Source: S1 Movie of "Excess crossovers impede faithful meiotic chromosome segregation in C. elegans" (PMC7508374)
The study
The authors use Caenorhabditis elegans carrying meT7, an end-to-end fusion of chromosomes III, X and IV. Earlier work showed that this long chromosome sometimes receives more than one crossover, whereas a normal worm chromosome typically receives one. They examine the meiotic divisions of the oocyte. meT7 strains have four chromosome pairs: meT7 plus the normal I, II and V.

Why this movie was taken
It is one of the live recordings made alongside imaging of fixed oocytes, and covers both meiotic divisions in a meT7 oocyte. Worms were shifted to 25 °C overnight (16–20 h), then cut open and mounted on an agarose pad. Microtubules (GFP::TBB-2) are shown in magenta and chromosomes (mCherry::HIS-11, a histone) in green. The left panel appears to be the merge and the right panel the chromosome channel alone. Spinning disk confocal, maximum projection of a 16 µm stack at 1 µm spacing, one stack every 5 s; 305 frames, so about 25 min if none were dropped. No clock or scale bar is visible in the frames supplied.

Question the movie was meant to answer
How do the chromosomes and spindle behave over time during the two meiotic divisions of a living oocyte carrying meT7?

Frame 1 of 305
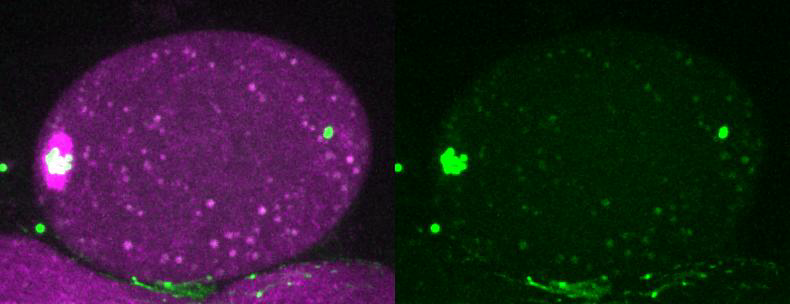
This is a fertilised C. elegans oocyte about to undergo its two meiotic divisions. GFP::TBB-2 reports tubulin and mCherry::HIS-11 reports chromatin. From other work, the oocyte spindle is built without centrosomes: microtubules assemble around the chromosomes and are sorted into two poles. Before anaphase the spindle normally shortens and turns end-on to the cortex [PMC7571700], and each division discards one chromosome set in a small polar body. The chromosomes are holocentric, so the usual single off-centre crossover defines a short and a long arm, telling the cell where to release cohesion in meiosis I and where to keep it until meiosis II [PMC7717579]. A meT7 pair held by several crossovers may lack that simple layout, and the movie tests whether it separates cleanly.

The oocyte is most likely in late prometaphase or metaphase I. Tubulin is concentrated in a compact, two-ended spindle lying lengthwise along the cortex, with all its chromatin in one lobed cluster in the middle. Overlap in the projection prevents a reliable count of the four pairs. No polar body is evident. The compact chromatin near the opposite end is probably the sperm's DNA, with no sperm aster yet; the dots outside the cell are probably other sperm.

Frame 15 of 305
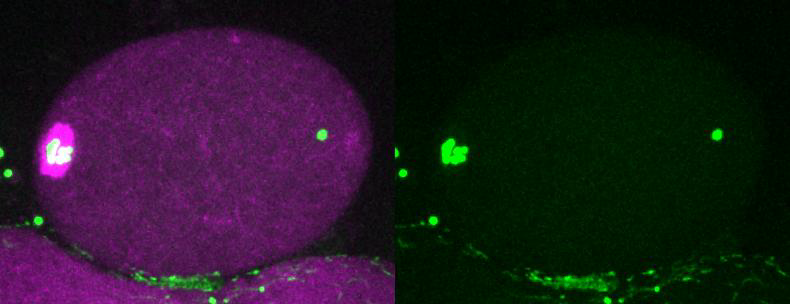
The oocyte is still in prometaphase or metaphase I after about 70 s, with its bivalents being rearranged rather than separated. The lobed cluster opens within the first 25 s into rod-like bodies with gaps between them. One conspicuously long rod on the cortical side lies roughly along the pole-to-pole axis. This probably reflects bivalents turning to line up with the spindle's microtubules, helped by a changing viewing angle. The long rod could be meT7, since three fused chromosomes should make an outsized bivalent, but histone signal alone cannot identify it. All the chromatin stays mid-spindle, and the spindle only rocks slightly, without clear shortening or turning end-on, so anaphase has not begun.

Faint, shifting tubulin wisps appear in the cytoplasm and between the sperm DNA and the nearby cortex. They are probably dynamic cytoplasmic microtubules, not an organised sperm aster. The granules fading in both channels are probably bleaching autofluorescence, not a cell-cycle response.

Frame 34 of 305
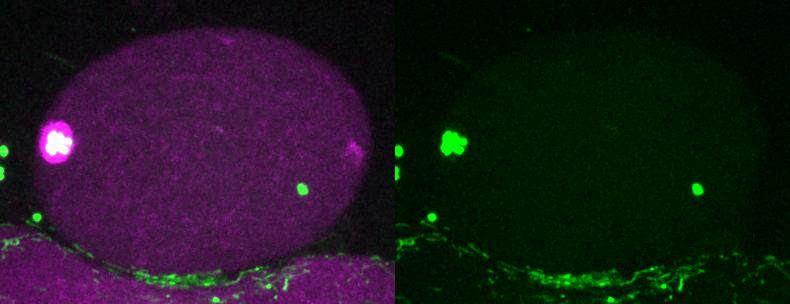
The oocyte's meiosis I spindle is now shortening, probably as it prepares for anaphase I. Over these 95 s it loses about a quarter of its pole-to-pole length with little change in width, going steadily from an elongated oval (about 1.6 times longer than wide) to a much rounder one (about 1.2 times). From other work, shortening follows activation of the anaphase-promoting complex and precedes end-on rotation [PMC4412107]. Tilting out of the viewing plane could add to the apparent shortening, and the rounded spindle no longer shows a clear axis, so rotation cannot be judged.

The bivalents stay in one mid-spindle cluster. The long rod persists until about frame 31, then merges into a compact, lobed rosette, through congression or a changed viewing angle; homologs have not separated.

The sperm DNA travels several micrometres, first along the cortex and then inward, probably carried by cytoplasmic streaming, which kinesin-1 and microtubules drive in meiotic embryos [PMC11288632]. The tubulin patch stays at the cortex, strengthening the view that it is not a sperm aster.

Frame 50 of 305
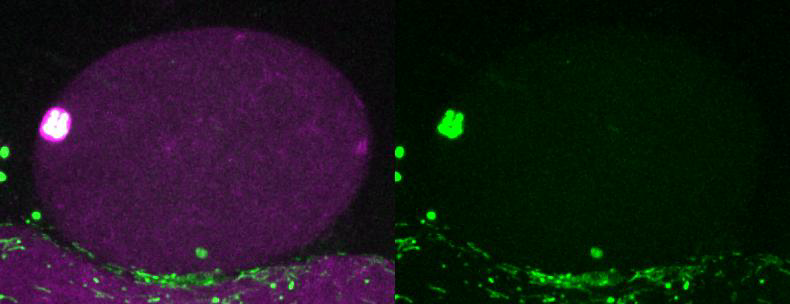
The meiosis I spindle finishes shortening and is probably entering anaphase I. It loses roughly another sixth of its length and becomes round around frame 45; after that its length holds while its width falls by about an eighth. From about frame 45 it also shifts a short way along the cortex. The bivalents stay in a tight rosette until about frame 47, with only passing grooves between them; by frame 50 a cleft divides the chromatin into two arms, one nearer the cortex and one deeper, still joined at one end. That arrangement would fit homologs starting to part in an end-on spindle, but the same gap could be space between bivalents seen from a new angle. Separation, and any lag by meT7, remains unproven.

The sperm DNA travels about a third of the oocyte's length, down to the side cortex and then along it toward the spindle half, most likely carried by streaming. Its histone signal dims, probably through depth or bleaching rather than decondensation. The tubulin patch stays at the far cortex, so it does not belong to the sperm DNA.

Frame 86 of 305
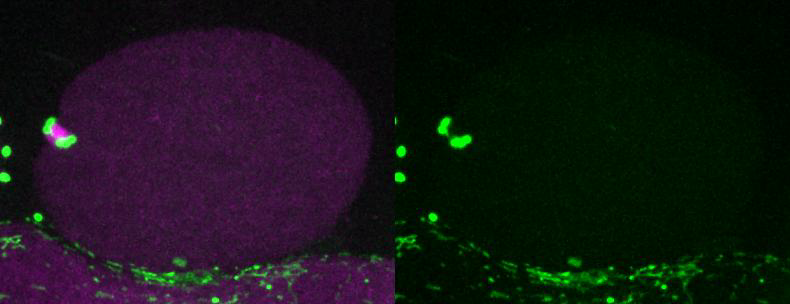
The oocyte is now carrying out anaphase I, and its homologs part over these 180 s. The cleft at frame 50 is best read as the start of this: it widens until one chromatin set lies at the cortex and the other deeper, so the division axis now points into the cortex. The sets hinge open instead of parting evenly. Chromatin still joins them on one side throughout. The link is broad at frame 74, thins sharply by frame 83 and remains a clear thread at frame 86, several times brighter than the cytoplasm. This is a chromatin bridge, and it could be a late-resolving meT7 pair with several crossovers, but a histone marker cannot identify it, and normal bivalents may also lag.

Tubulin appears between the sets from about frame 58 and clears from the outer poles by about frame 76. In other C. elegans oocytes, such central microtubules push chromosomes apart [PMC5684144]. By frame 86 the cortex indents beside the spindle and the outer set sits in a bulge, so polar body extrusion is probably beginning.

The sperm DNA reverses course after about frame 62, consistent with streaming, which can change direction. The far cortical tubulin patch fades.

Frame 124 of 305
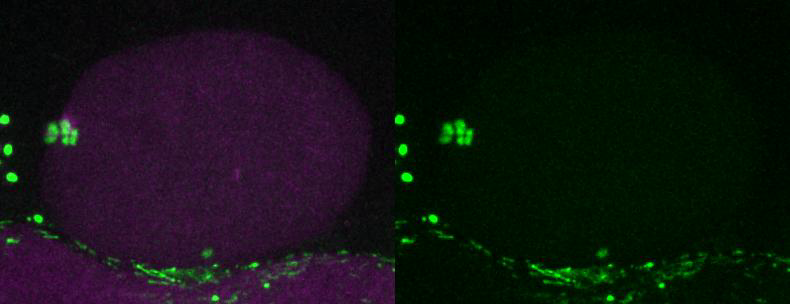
The oocyte is completing meiosis I and starting to prepare for meiosis II, but a chromatin bridge still spans the two sets. The central microtubules narrow from a broad wedge to a thin strand by frame 100 and fall to near background at frames 105–110 as the chromosome sets move farther apart. This probably reflects the cytokinetic ring squeezing the midzone, although no membrane marker shows scission. The cortical notch beside the outer set deepens to about frame 113 and then flattens, leaving the outer set just outside the tubulin-filled cytoplasm, as expected for the first polar body. A histone thread between the sets is faintest around frames 98–108 yet stays about two to three times the cytoplasmic level, and it is still there when the midzone tubulin has gone. It therefore does not look like tubulin signal leaking into the histone channel.

The sets then come closer, in part because the inner one returns to the cortex, and the thread brightens as the gap shortens. Both sets loosen into separate bodies, about four in each. That fits an even 4:4 split of the four pairs, but overlap prevents a firm count. Weak tubulin signal beside the inner set from about frame 114 may be the meiosis II spindle starting to assemble.

The dim, compact body thought to be sperm DNA drifts away from the spindle, then stalls after frame 111.

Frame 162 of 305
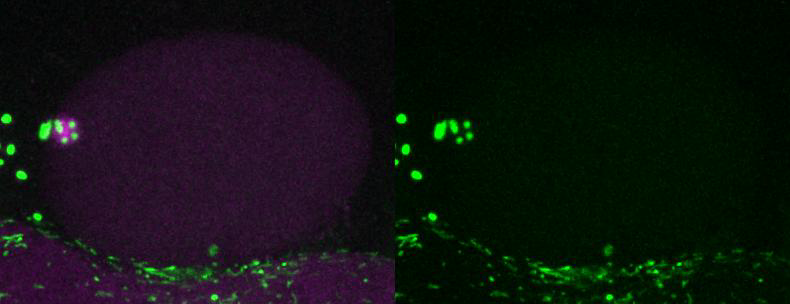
The oocyte is building its meiosis II spindle around the chromosomes it kept, one of which is still tethered to the discarded set. Tubulin, barely present at frame 124, accumulates around the inner set over 190 s, most strongly between about frames 143 and 156. By frame 156 it forms a round mass without clear poles, probably a prometaphase II spindle still being sorted, or one seen nearly end-on.

The inner chromosomes spread within this mass. From about frame 134 they resolve into one elongated body and three small ones, supporting the earlier count of four. The large body is probably meT7, with the small ones I, II and V, although size alone cannot prove identity. It stays on the cortical side, poorly aligned with the others. A histone strand joins one end of it to the outer set throughout, and brightens as the two draw closer. At the other end of the same gap the signal falls nearly to background, so this is a local strand and not general blur. The simplest reading is that the meiosis I bridge, probably meT7 chromatin, has not resolved; chromatin overlapping in depth is less likely.

The outer set gains little tubulin and merges into one dense mass, consistent with first polar body chromatin. The probable sperm DNA barely moves, with no aster evident.

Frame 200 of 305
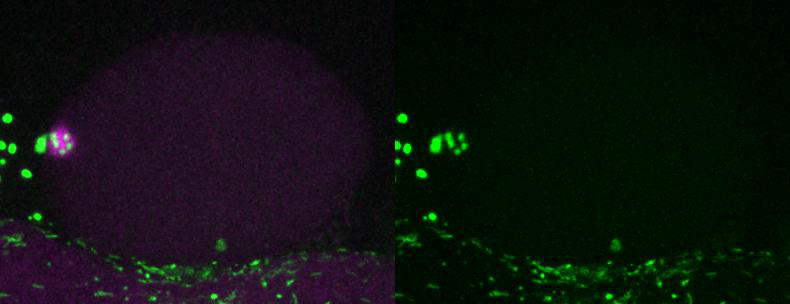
The oocyte is still assembling and organising its meiosis II spindle, without clear anaphase II. Tubulin keeps accumulating around the retained chromosomes, and the round mass becomes a denser, elongated body by about frames 183–194, tapering at ends that lie roughly along the cortex. This probably reflects microtubules being sorted toward two poles. By frame 200 it has lost about a seventh of that length and looks nearly round again, which could be the start of shortening before anaphase II or simply tilt.

The four chromosome bodies persist without visible sister separation. The three small ones stay on the inner side, while the long one, probably meT7, remains on the cortical side, so they do not form a single tidy plate. The histone strand from one end of the long body to the first polar body chromatin persists through the interval, always at the same end, and the two shift together. That strengthens the case for an unresolved meT7 bridge that has outlasted meiosis I, although without a meT7 label close packing in depth cannot be fully excluded.

The probable sperm DNA stays far from the spindle, with no aster evident.

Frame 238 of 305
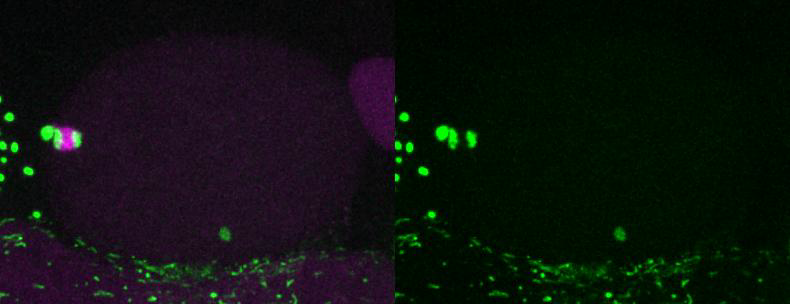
The oocyte enters anaphase II, and its sister chromatids are probably parting. The spindle stays round until about frame 218. From about frame 209 the four bodies break up into more numerous small ones, which probably marks sisters coming apart. By frame 219 they line up as two parallel, bar-like sets, one cortical and one deeper, and the gap widens by about a third through frame 238. The axis that earlier lay along the cortex now points into it, so the spindle probably turned end-on while it was round. Spindle tubulin, previously spread around the chromosomes, now concentrates between the sets, as in anaphase I, where such central microtubules are thought to push chromosomes outward.

No distinct bridge is evident across the new gap at frame 238. The sets look similar in size, which suggests sister separation rather than the long body simply parting from the small three, but individual chromatids cannot be counted. The strand to the first polar body chromatin is still visible at frames 218–219, now running into the cortical set. The polar body chromatin then rounds into a dense ball touching that set, so it cannot be seen whether the suspected meT7 link ever breaks.

The probable sperm DNA looks slightly larger, perhaps beginning to decondense, though changing orientation could explain it.

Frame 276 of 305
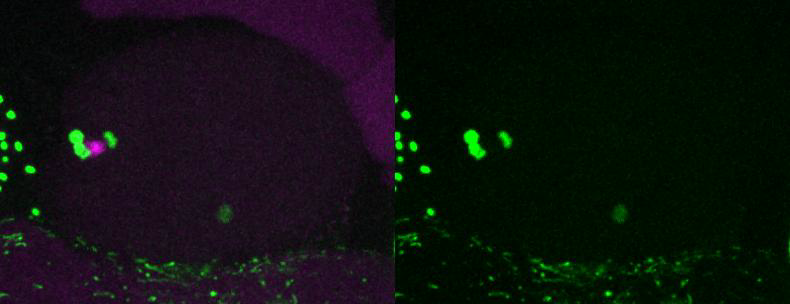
The oocyte is carrying anaphase II toward completion, with its sister chromatid sets still moving apart over these 190 s. The distance between them grows by roughly two-thirds, and histone signal in the gap falls nearly to background, so at this resolution meT7 sisters show no bridge or lag, unlike the homologs in meiosis I. The central tubulin narrows from a broad block to a compact ball by frames 270–276, lying closer to the outer set. This resembles the midzone narrowing of meiosis I and probably reflects the cytokinetic ring squeezing it as the second polar body forms, although scission cannot be seen. The cortex indents at this site, and both discarded sets shift inward with it.

The outer set swings around the first polar body chromatin and packs into a compact, brighter mass still touching it, so the fate of the suspected meiosis I link cannot be seen. The inner set looks dimmer, but depth or packing could explain that, so unequal segregation cannot be inferred.

The probable sperm DNA enlarges and dims, strengthening the case for decondensation into a pronucleus; no aster is evident.

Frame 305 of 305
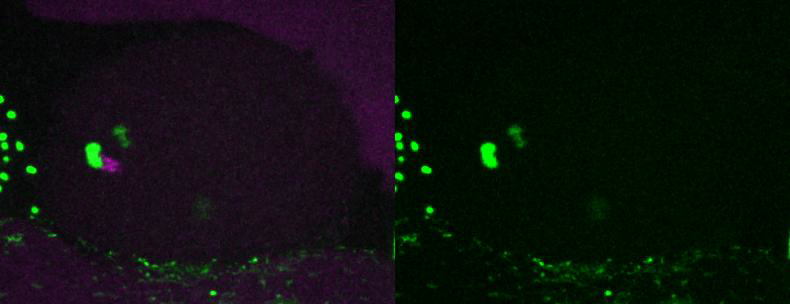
The oocyte is finishing meiosis II and its retained chromosomes are probably starting to form the maternal pronucleus. Over these 145 s the inner set loosens from a compact bar into a larger, dimmer group of patches. The probable sperm DNA also spreads, until it is barely visible. Two separate chromatin masses loosening together suggests a shared cytoplasmic exit from meiosis, while the polar body chromatin stays dense and bright, arguing against bleaching alone, although depth could add to the dimming. No nuclear envelope is labelled.

The inner set moves away and off the division axis, but the tubulin remnant stays beside the polar body chromatin. It is probably a leftover midzone no longer moving the chromosomes, though scission remains unseen. The indentation of the cortex deepens into a narrow cleft leading toward the two polar body masses as they move further in, so they may still be outside the cytoplasm, at the cleft's tip.

The two masses pack into one bilobed shape, hiding the suspected meiosis I link. Thus meT7 blocks neither division here: meiosis I shows a chromatin bridge that persists to the start of anaphase II, meiosis II no distinct bridge of its own, but accurate segregation cannot be confirmed.

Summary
This fertilised oocyte divided its chromosomes twice, using acentrosomal spindles at the cortex. It began in prometaphase or metaphase I, its spindle lying along the cortex. The spindle shortened and rounded up from about 1 to 4 min (frames 15–50), then the homologs parted, opening like a hinge, with a chromatin bridge still joining them at about 7 min (frame 86). Tubulin left the poles and concentrated between the sets, probably helping push them apart, then narrowed and fell to near background by about 9 min (frames 105–110). The bridge did not disappear with it. A second spindle gathered around the retained chromosomes, most strongly from about 12 min (frame 143). They resolved into one long body, probably meT7, and three small ones, the long one joined by a strand to the first polar body chromatin. The bodies split into smaller ones from about 17 min (frame 209), anaphase II was evident by about 18 min (frame 219), and the gap widened until about 23 min (frame 276). By 25 min the retained chromosomes and the probable sperm DNA were loosening, probably as pronuclei began to form, while the presumed polar body chromatin stayed dense. Neither scission nor nuclear envelopes were labelled.

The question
The movie answers this partly. The order of spindle behaviour is clear: shortening, anaphase I, disassembly, reassembly and anaphase II (frames 15–50, 50–86, 86–110, 124–200 and 209–276). Chromosomes complete two visible separations, so meT7 blocks neither. In anaphase I a chromatin bridge joins the sets and thins but never reaches background (weakest around frames 98–108). As the sets come back together, a strand from the long body to the first polar body chromatin is seen from about frame 126 to the start of anaphase II (frames 218–219). Anaphase II shows no distinct bridge of its own (frames 238–276). A histone marker cannot prove that meT7 forms the bridge or that extra crossovers cause it. One oocyte without a normal-karyotype control cannot show how abnormal this is, and segregation accuracy remains unknown.

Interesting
1. The bridge outlasts meiosis I. The strand sits at one end of the long body while the other end of the same gap is nearly dark, so crowding alone explains it poorly. In another recording from this study (S3 Movie) a comparable bridge fades to background before anaphase II, so the timing of resolution differs between oocytes. Confidence that the strand persists is fairly high; that it is meT7 is moderate. Here the tethered end seems to enter the cortical set, which is discarded too. If so, the second polar body may remove an unresolved bridge harmlessly, which is a guess. Tagging meT7 and comparing normal-karyotype oocytes would test it.

2. Both presumed polar body masses end well inside their earlier position, with a tubulin remnant beside them. The cortex indents there from about frame 262, forming a cleft that leads toward them, so they may have stayed outside the cytoplasm while the surface folded in. Failed or reversed extrusion, or pushing by tissue that slides over the embryo from about frame 235, remain possible. The displacement and cleft are fairly certain, the cause is not. A membrane marker would distinguish these.

3. Maternal and probable sperm chromatin loosen together while the polar body chromatin stays dense. The cytoplasm may send a meiotic-exit signal that polar bodies do not receive or answer. Confidence is moderate, because depth also affects brightness. Nuclear-envelope and cyclin B reporters would test this.

